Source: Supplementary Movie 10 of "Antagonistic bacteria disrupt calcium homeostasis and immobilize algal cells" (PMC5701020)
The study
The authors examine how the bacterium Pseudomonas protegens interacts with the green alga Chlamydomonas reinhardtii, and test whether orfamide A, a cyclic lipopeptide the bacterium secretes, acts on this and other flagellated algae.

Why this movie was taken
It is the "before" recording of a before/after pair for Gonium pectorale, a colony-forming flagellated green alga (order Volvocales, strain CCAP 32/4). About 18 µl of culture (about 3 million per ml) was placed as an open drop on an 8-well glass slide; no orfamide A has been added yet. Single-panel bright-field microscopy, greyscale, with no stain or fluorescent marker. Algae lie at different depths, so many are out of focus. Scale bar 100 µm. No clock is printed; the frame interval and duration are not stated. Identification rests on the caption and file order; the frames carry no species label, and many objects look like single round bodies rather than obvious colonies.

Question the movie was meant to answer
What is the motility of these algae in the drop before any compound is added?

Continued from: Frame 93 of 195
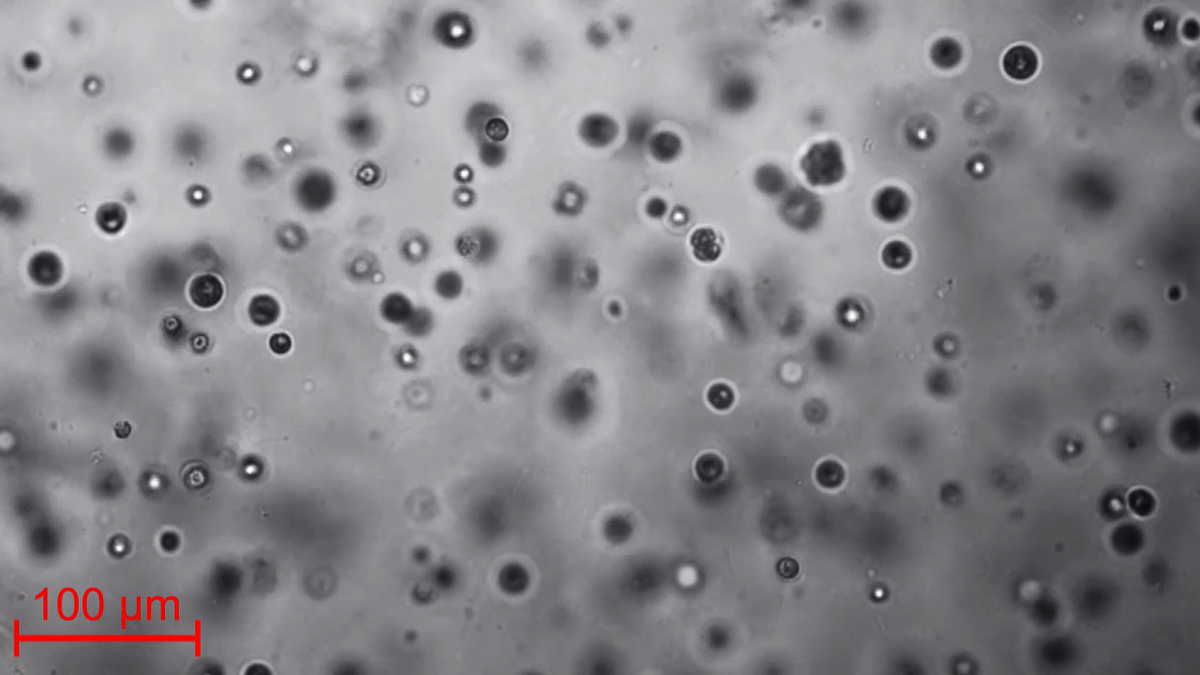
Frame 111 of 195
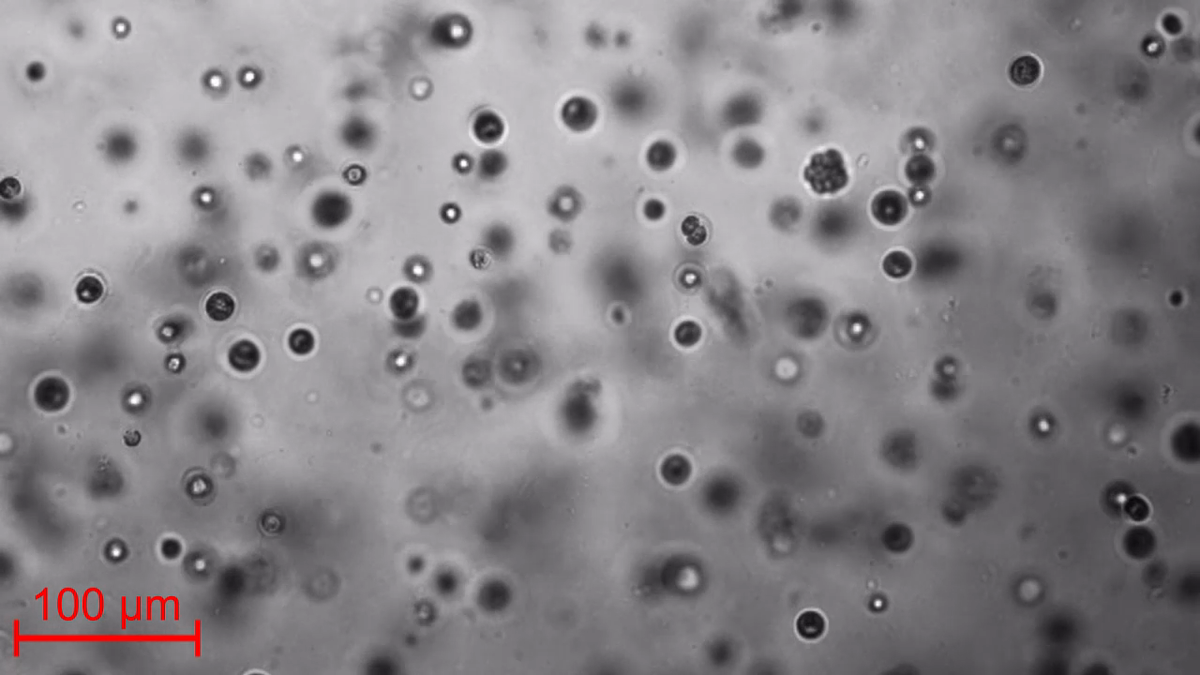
Flagellar swimming persists, and circling is now plainly common: roughly four in ten of the active algae bend their paths by more than 150°, most of them clockwise. A sharply focused single beside the large lobed body loops round in about 18 frames, so a link between cells is not needed for circling. Chlamydomonas and Gonium are known to swim along helices when their flagellar thrust is uneven (PMC7617974, PMC7616084); a helix seen end-on, or one flattened near a surface, would look like these loops.

The large lobed body right of centre, about 25 µm across, resolves into a rosette of at least seven rounded units, as expected for a compact Gonium colony or daughters not yet spread into a plate. A smaller body near the centre turns from several lobes to two dark units inside a clear oval rim, possibly a mother wall or matrix around retained daughters, though a diffraction halo contributes. A bright-centred single crosses it and emerges below, so this is overlap, not daughter release. Neither clump propels itself much, nor does the four-unit cluster.

Some unlinked cells travel much further: one at the far left moves steadily about 70 µm downward, while others below the centre go 50 µm obliquely down and 35–40 µm upward. The left pair turns roughly 230° clockwise, about 13° per frame, at 17–19 µm spacing.

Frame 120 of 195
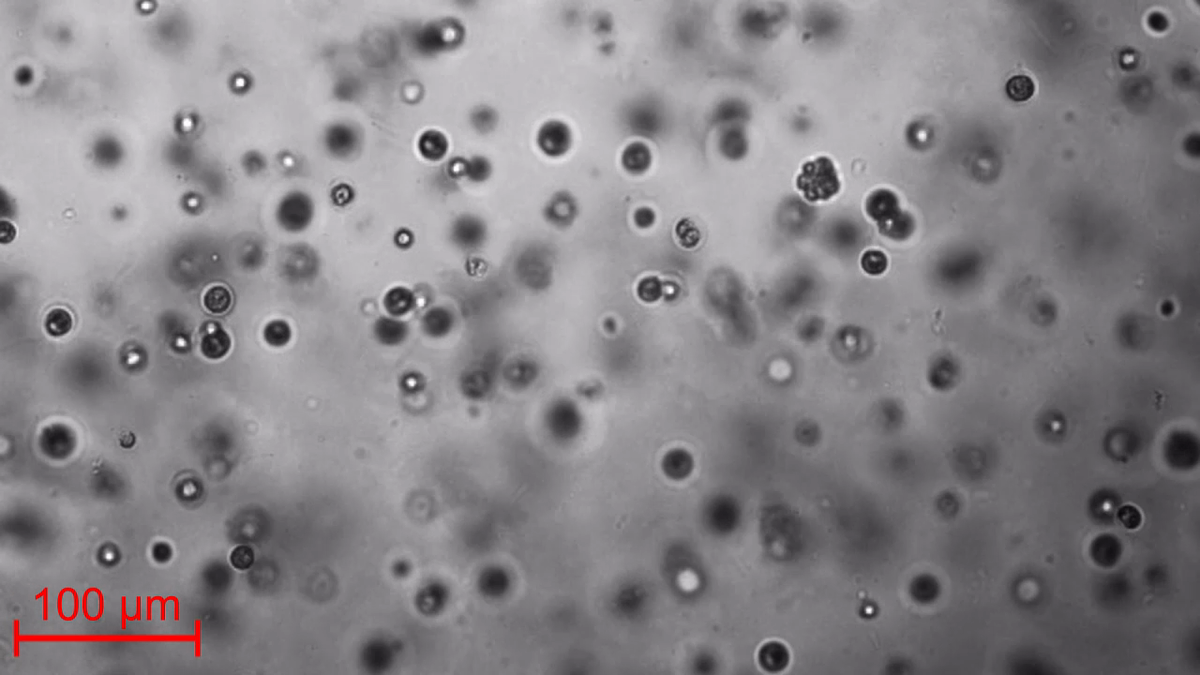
Flagellar swimming carries on, and single algae again pass one another without joining. A dark alga above the centre travels about 30 µm leftward, another near the centre about 33 µm obliquely upward, and one toward the lower right about 32 µm down and to the right. These paths outrun a leftward drift of a few micrometres. A bright-centred single slides across a dark alga left of centre and emerges beside it, so these two were only overlapping. Two upper-left algae separate from about 19 to 38 µm, so matrix was not holding them.

The left pair turns another 75–80° clockwise at 17–18 µm spacing, about 9° per frame. It is slower than before even up to frame 117, before a dark alga overlaps it, so its thrust probably varies somewhat.

The smaller body near the centre turns from two units to several lobes within its rim, strengthening the case for retained daughters or a compact young colony. Like the intact rosette and four-unit cluster, it moves no further than drift would carry it.

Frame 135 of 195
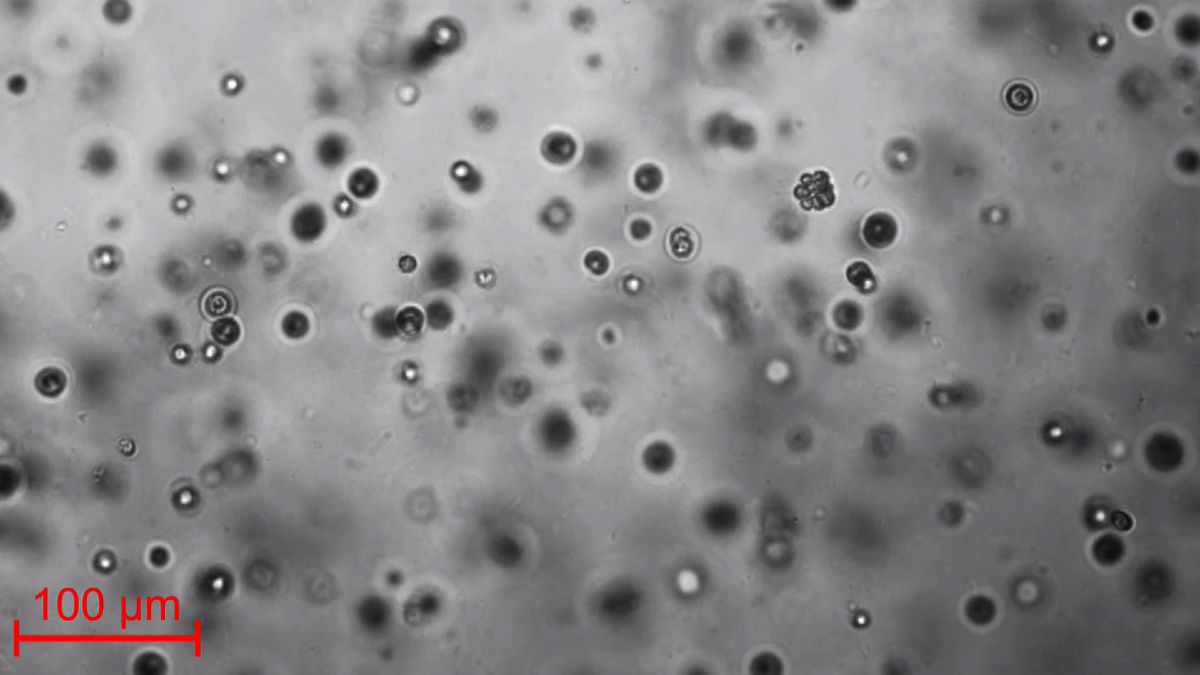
Swimming by single algae remains vigorous, and another contact proves temporary. Two touching dark algae to the right of the rosette part from about 14 to 29 µm, so matrix was not joining them. A dark alga near the centre likewise pulls about 33 µm away from a bright-centred neighbour, while another left of it moves steadily about 44 µm down and leftward, as sustained flagellar thrust would produce.

The left pair turns nearly 200° clockwise, about 13° per frame, so its slower turn in the previous interval was brief. Its spin is fastest, about 16° per frame, while its two cells look only 13–14 µm apart, as would happen if the pair tilts while circling. The dark alga that overlapped it moves upward as the pair shifts about 10 µm down, confirming that it is not attached.

The rosette now presents a clearer ring of rounded units, probably because it has tilted. That fits a compact young colony, although unreleased daughters remain possible. It and the smaller rimmed body move only about 7 µm downward, much like several neighbours in focus, so local flow could account for their travel.

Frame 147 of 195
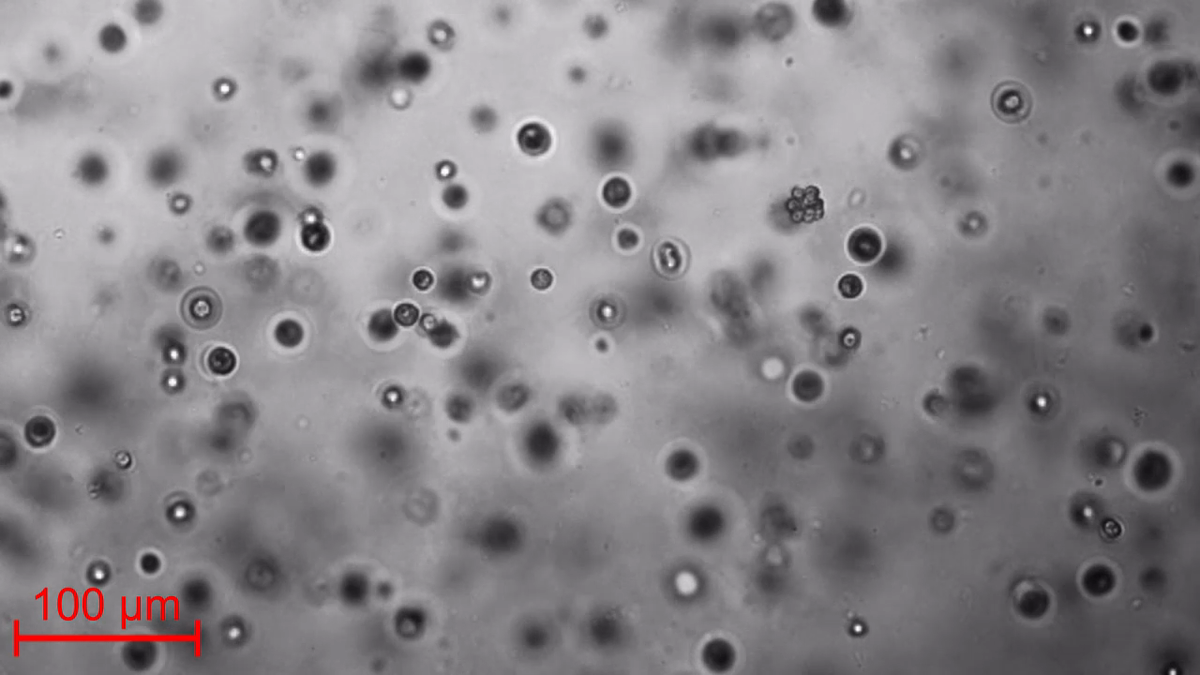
The left pair reverses its apparent spin, the clearest change in any one swimmer so far. After turning clockwise, it stops rotating for about four frames around 136–139 while its midpoint shifts a few micrometres sideways. Its two cells then close from about 18 to 12 µm apart, and it turns roughly 85° counterclockwise by frame 147. Such foreshortening followed by reversal is what a tumbling pair would show if it flipped over and was then viewed from its other face, so a change in flagellar beating is possible but not required. The spacing recovers to about 15 µm, so the link holds.

Single algae still propel themselves vigorously. A dark alga below the rosette moves steadily about 45 µm down and leftward, and another at the upper left covers about 39 µm in a similar direction, passing over a smaller neighbour. Both far outrun a drift of roughly 6–11 µm that way. The rosette and the rimmed body move about 7–10 µm with it, so they show no clear thrust of their own; the rosette's units change arrangement slightly, probably by tilting.

More contacts break. Two touching cells just above the left pair part from about 16 to 31 µm, and a dark–bright pair beneath the rosette from about 8 to 29 µm. Left of centre, a bright-centred cell emerges from behind a dark one; overlap at different depths explains this better than daughter release.

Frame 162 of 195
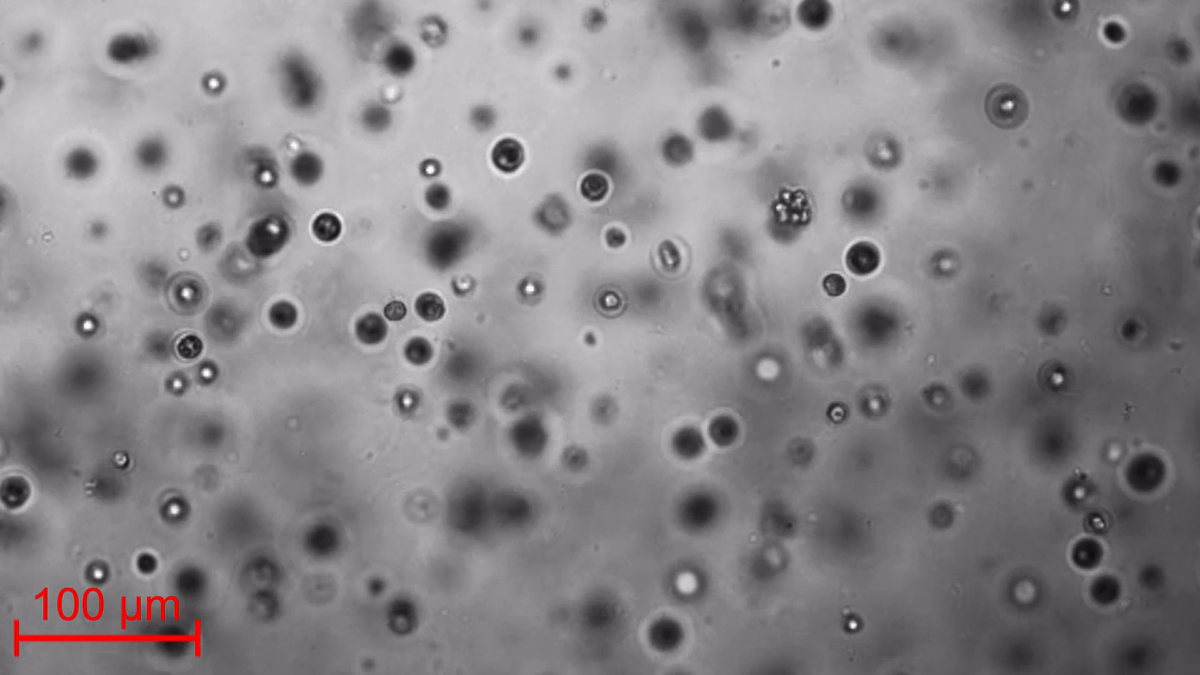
Flagellar swimming is still bringing free algae together as readily as it parts them, which shows how chance pairs arise in this drop. One dark alga below and right of centre swims steadily about 50 µm leftward and slightly down, ending beside another about 20 µm away. At the lower right, an alga travels about 40 µm rightward while its neighbour rises; their spacing closes from about 38 to 22 µm. Neither pairing shows attachment. At the far left, another swimmer covers about 35 µm, mainly downward. About a third of the active algae turn clockwise through more than 150°, and almost none the other way.

The left pair, by contrast, now circles counterclockwise. It turns about 115°, near 8° per frame, and advances about 1.2 µm per frame where it had made about 1.6–1.7 in its earlier circling. Its spacing is mostly 17–18 µm, so tilt alone does not explain the slowing; both turn and advance fall together while the loop stays much the same size, as weaker flagellar thrust would give.

The rosette keeps its units together and shifts only a few micrometres; their brighter centres probably reflect a change in focal depth. The rimmed body, with its two inner units, barely moves. Neither shows clear propulsion.

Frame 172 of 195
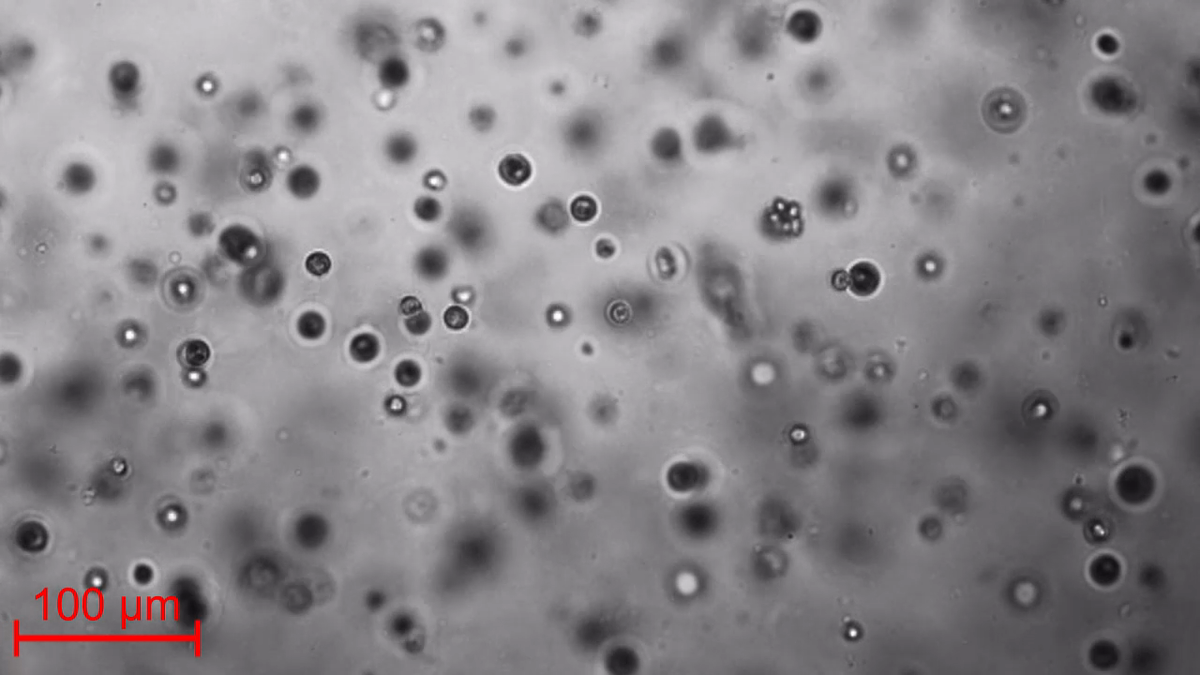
Encounters keep forming and dissolving among the free swimmers, which follows up both approaches I described last time. The lower-right pair separates from about 22 to 46 µm as one alga swims right and then down, so that approach was transient. The two dark algae below and right of centre instead close to overlap within a few frames, swing around each other and shift about 22 µm downward, beyond a local drift of a few micrometres. Matrix attachment is unlikely so soon; they are probably passing at different depths.

Left of centre, a granular cell emerges from an overlap with a dark one and ends about 21 µm away, while another granular cell moves in over it. The dark cell's size is unchanged, so exchange of neighbours explains this better than daughter release.

The left pair continues counterclockwise by roughly 90°, near 9° per frame, although a dark alga partly hides it from about frame 167. The rosette and rimmed body remain intact and move only about 8 and 5 µm, without clear propulsion.

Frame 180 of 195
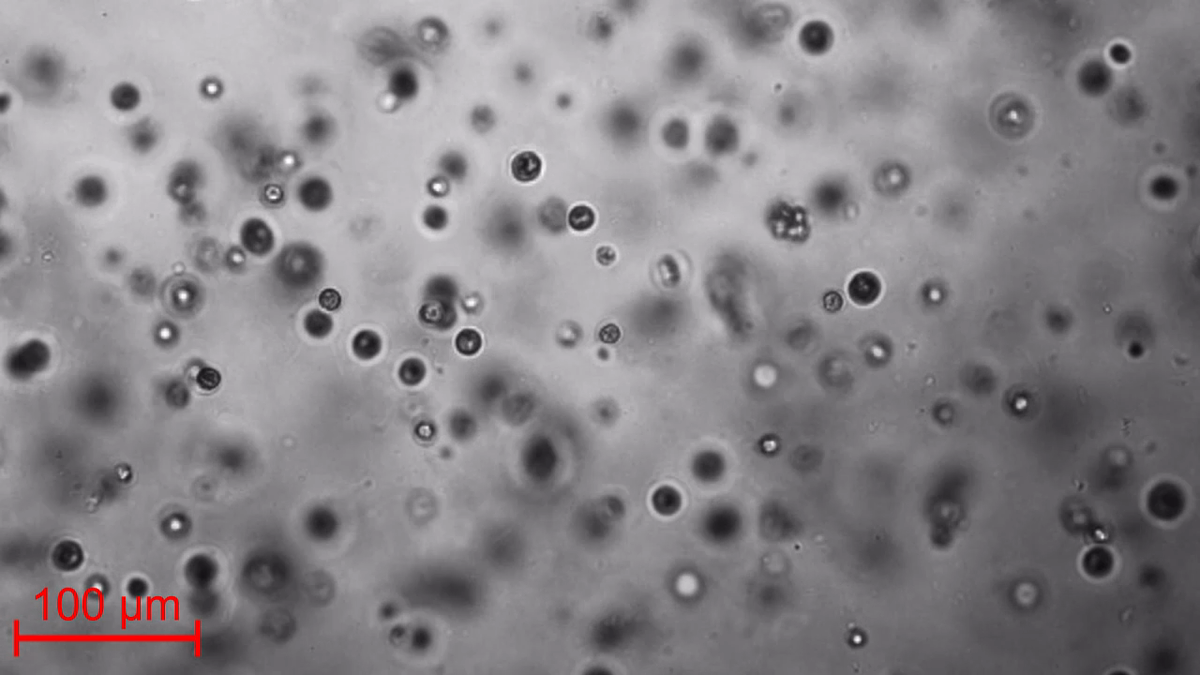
Free swimmers keep breaking their chance contacts, which settles one pairing from last time: the two dark algae that swung around each other below and right of centre stay overlapped briefly, then part steadily to about 30 µm, so matrix was not joining them. A small granular alga likewise separates from the large dark body right of centre, from about 13 to 20 µm. Another, left of centre, swims about 21 µm downward until it almost touches a dark cell.

Larger, blurred bodies also move actively. One toward the lower right travels roughly 65 µm obliquely downward, far beyond the drift of a few micrometres, and ends overlapping another. An elongated one below the centre turns from oblique to nearly horizontal, as an edge-on plate or doublet might, though blur hides its cells.

A dark alga still covers much of the left pair, so its spin cannot be measured reliably. The rosette and rimmed body stay intact and barely move, again without clear thrust.

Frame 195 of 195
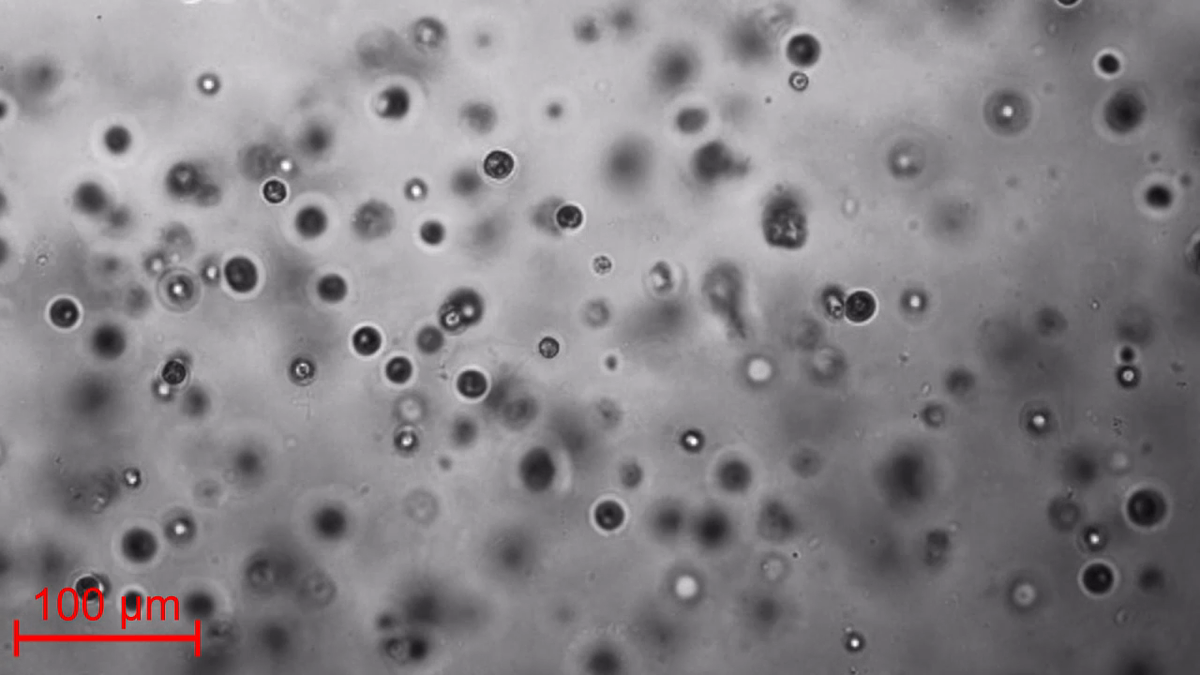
Free algae still swim by flagellar thrust in the last frames, so the pre-orfamide baseline is actively motile. At the far left, two overlapping dark algae separate to about 29 µm while both move 30–45 µm up and rightward, against a leftward drift of a few micrometres. A single below the centre moves steadily about 42 µm leftward. A small granular alga crosses a dark one left of centre and emerges below after about 42 µm, so they only overlapped. Other active algae circle instead, about a quarter of them clockwise through more than 150° and only a few counterclockwise.

Beside the large dark alga right of centre, the granular alga closes back into contact, so its earlier separation was not lasting.

The left pair reappears around the dark alga and turns clockwise by about 80° between frames 189 and 195, so its counterclockwise spell has ended. The switch happened while the pair was largely hidden; another flip is likely, but I could not see it. The rosette hardly moves as a blurred alga overlaps it, and the rimmed body shifts a few micrometres with the drift. Why the rosette and rimmed body lack clear thrust remains unknown, so loss of travelling and circling in the free swimmers would be the clearest sign of an orfamide effect.

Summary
The drop holds algae that swim by beating flagella, powered by dynein, although no flagella are resolved here. No clock is given, so times are frame numbers.

Free, mostly single-looking algae swam from frame 10 to 195, often 20–50 µm between notes and in differing directions. In any 30-frame stretch, about a quarter to a third of the trackable bodies moved actively, at roughly 1.6 µm per frame. About half of these went round in loops, typically 17–18 µm across and mostly clockwise, so start-to-end distances understate their swimming. The share moving more than 10 µm in 10 frames slipped from about 30–35% early to 20–27% later, but active swimmers were no slower. Contacts between algae formed and broke repeatedly (53, 93, 135, 172–180).

One pair at the left stayed linked near 17 µm and swam in small circles, one loop per turn, at about 9–16° per frame. It circled clockwise until about 136, counterclockwise and more slowly from 140 to at least 173, and clockwise again by 189. A four-unit cluster resolved by 53 and a rosette of at least seven units by 111; neither clearly propelled itself.

Slow flow carried passive-looking bodies roughly 30–80 µm over the movie, most of them downward, differing with depth.

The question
Before any compound is added, many algae swim actively, and motility persists to the end. The movie answers this well in kind, less well in amount. Frames 10, 30, 53, 111 and 195 show algae moving against the drift or in opposing directions, which flow alone cannot explain. The paired recording after orfamide A supports this: over its first 60 frames, only about 2% of tracked displacements exceed 10 µm in 10 frames once drift is removed, against about 26–30% here, and I found no looping. Motility here is mixed: travelling singles, circling singles and groups, and bodies with little movement of their own.

The movie does not give swimming speed per second, because the frame interval is unknown, or a reliable motile fraction, because algae leave focus. It is weak evidence about intact *Gonium* colonies, since most clear swimmers look single. One before/after pair also cannot separate orfamide A from handling or solvent.

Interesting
1. Circling is common and keeps its direction: among the long tracks that curved throughout, 33 of 36 turned the same way in both halves, 30 of them clockwise. Helices from uneven flagellar thrust are known in *Chlamydomonas* (PMC7617974) and *Gonium* (PMC7616084). Helices seen end-on, perhaps because cells swim along the light path, or swimming close to a surface could give this bias. I am confident of the circling, not its cause. Record different depths, with the light from the side.

2. The left pair reverses its apparent spin near 136–140, just as its cells look closest together (about 12 µm). It probably flipped over, but a change in flagellar beat is possible. Its later slowing (147–162) is not explained by tilt, since its spacing was then mostly 17–18 µm. In the recording after orfamide A, a linked pair drifts through 300 frames without spinning, which supports flagella as the driver. High-speed imaging of the flagella would decide between a flip and a changed beat.

3. Single-looking swimmers predominate, while the rosette and the rimmed body with inner units (111–162) mainly drift. They could be compact young colonies or daughters retained in a mother wall, with flagella inactive, short or lost; the culture may also be dissociated or mixed. My confidence is low, and no release was seen. Follow them for hours with wall and flagellar labels, recording whether they hatch, spread into plates or begin swimming.

